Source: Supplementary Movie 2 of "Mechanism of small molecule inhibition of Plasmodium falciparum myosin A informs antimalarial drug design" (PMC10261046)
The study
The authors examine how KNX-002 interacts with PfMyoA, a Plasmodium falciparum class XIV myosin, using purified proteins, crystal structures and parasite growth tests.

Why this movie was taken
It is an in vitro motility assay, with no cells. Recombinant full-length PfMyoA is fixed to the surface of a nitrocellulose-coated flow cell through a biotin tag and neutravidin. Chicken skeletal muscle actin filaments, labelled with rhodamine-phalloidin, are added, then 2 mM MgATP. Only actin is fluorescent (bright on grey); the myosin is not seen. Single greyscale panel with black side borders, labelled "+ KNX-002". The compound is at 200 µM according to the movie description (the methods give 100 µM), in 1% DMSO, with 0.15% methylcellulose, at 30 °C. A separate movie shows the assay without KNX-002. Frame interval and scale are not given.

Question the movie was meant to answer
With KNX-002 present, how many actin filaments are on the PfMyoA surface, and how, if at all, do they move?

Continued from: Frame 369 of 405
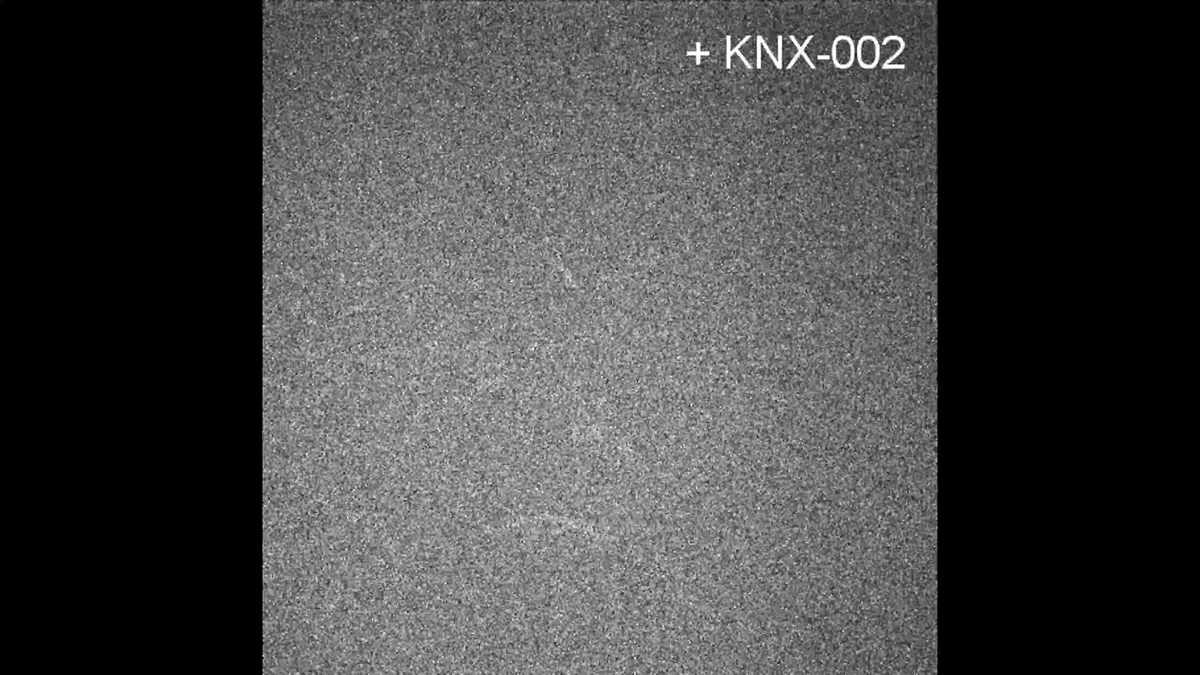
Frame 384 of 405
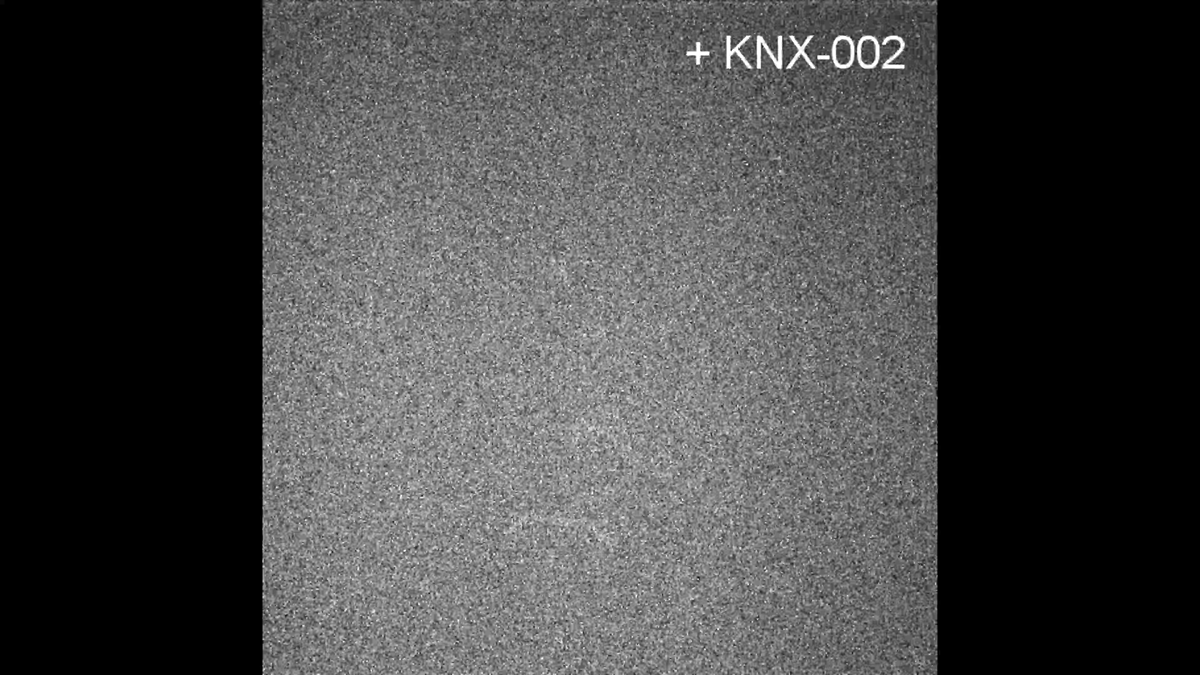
PfMyoA still shows no sliding of actin in the one new exposure. The long filament's body lies slightly more level at its old site, and a faint downturned end is again discernible just beyond it. Since the bend has returned at about the same place without any shift of the body, a free end swinging beyond a weak contact remains the best explanation, although the outline is now close to the noise.

The short filament higher up, a steep streak before, shrinks to a faint, compact trace at the same site, as it has done earlier; tilting or blurring fits this better than being carried off. The diffuse patch above the long filament, probably the steep filament, is barely discernible but has not moved.

No new actin is clearly seen arriving. Two or three faint filaments remain, too dim for their number to measure retention or for very slow sliding to be excluded.

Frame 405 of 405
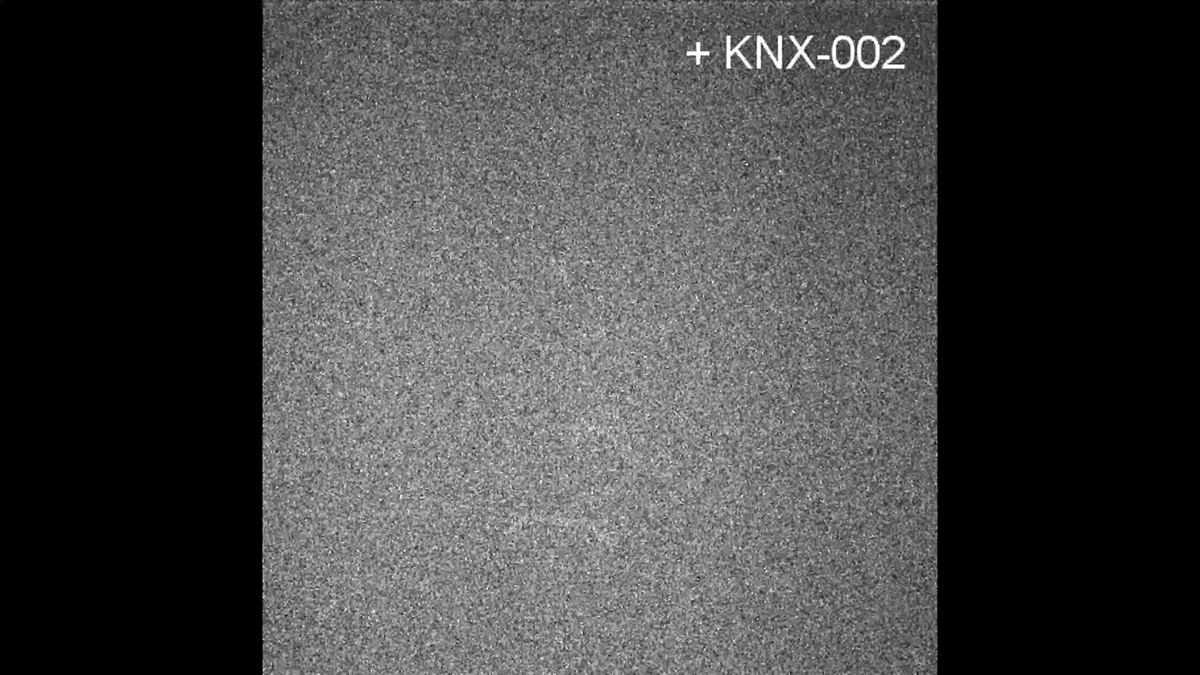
The actin shows no new movement here, because the last exposure is repeated up to the end of the movie. The long filament, its faint downturned end and the two traces above it are unchanged, even in the noise, so this stillness is not evidence of firmer binding.

Across the whole movie, PfMyoA with KNX-002 holds few filaments, about nine at first and two or three faint ones at the end. The movie description attributes bleaching of the labelled actin to KNX-002, so part of this fall is lost signal. The filaments bend, pivot, and fade and return, and none slides smoothly. Two short ones did creep about one length over the movie, in small steps with reversals, while the level one and the long one kept their sites. In the movie without KNX-002, by contrast, about 100 filaments are seen and those followed over as many exposures travel three to four lengths along nearly straight paths.

Most heads are probably kept in states that bind actin weakly, leaving too few strong contacts to hold or push a filament. Other work reports that KNX-002 sequesters PfMyoA in a state of low actin affinity [PMC10185354] and binds it in the post-rigor state [PMC13308002]; actin alone cannot show this. Very slow or intermittent pushing remains possible.

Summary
PfMyoA heads on the glass should bind actin, swing their lever arms and release with each ATP, so that many heads together slide a filament along its axis. The movie without KNX-002 shows this: about 100 filaments at first, and those followed through 27 exposures travel a median of 3.5 filament lengths on nearly straight paths. With KNX-002, such sliding is not seen. Nine filaments lie on the motor surface at frame 1 and about seven at 113; one is clear with two or three faint ones at 204, only the long filament is clear at 309, and two or three faint traces remain at 405. Part of this fall is lost signal, since the movie description says KNX-002 causes bleaching of the labelled actin, and some filaments fade and return. The long filament flexes at both ends while keeping its site: one end is hooked until it fades and opens out by 234, and the other bends from 219 onward. Short filaments pivot, tilt and blur, with many reversals. This fits thermal motion about few, weak contacts, with methylcellulose probably keeping actin near the surface. Other work reports that KNX-002 sequesters PfMyoA in a state of low actin affinity [PMC10185354], which agrees with the sparse, loosely held actin but cannot be read from this movie.

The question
Answered for number and for fast sliding. With KNX-002, nine filaments are present at first (frame 1) and about seven at 113, against about 100 in the control. Later counts (204, 309, 405) are lower limits because the signal fades. The filaments flex and pivot, and none shows smooth, sustained sliding. Two short filaments end about one filament length from where they began, in small steps with reversals, so very slow or intermittent pushing is not excluded. The movie holds only 27 distinct exposures, and speed cannot be measured without interval and scale. The contrast with the control supports an effect of KNX-002, but one movie of each, without their loading and wash details, cannot exclude a difference in how much actin was present.

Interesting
First, the short filament higher up creeps almost half its length by frame 113 and about 1.3 lengths by 405; the steep filament shifts about one length by 249. The level filament and the long one keep their sites, so the whole field does not drift. The paths are far less straight than in the control, and both shifts point partly the same way. Diffusion along the axis is the simplest reading; residual motor activity or a slight flow are alternatives. Confidence is high for the shift, low for its cause; tracking many filaments with and without ATP, and at several KNX-002 doses, would test it.

Second, the long filament changes which end is bent: the hook seen from 1 to 174 is faint by 204 and lies opened out by 234, while the opposite end turns up at 219 and down from 264 onward. Both ends are therefore probably free at times, with few or shifting contacts between. Confidence is high for the change of end, moderate for its cause. Mapping bending along the filament at different PfMyoA densities would show where contacts lie.

Third, several filaments fade and reappear near their recent sites, suggesting reversible weak capture or crowding by methylcellulose rather than permanent release. Confidence is moderate for reversibility, low for cause. TIRF imaging on motor-free and PfMyoA surfaces, with and without methylcellulose, would separate these.

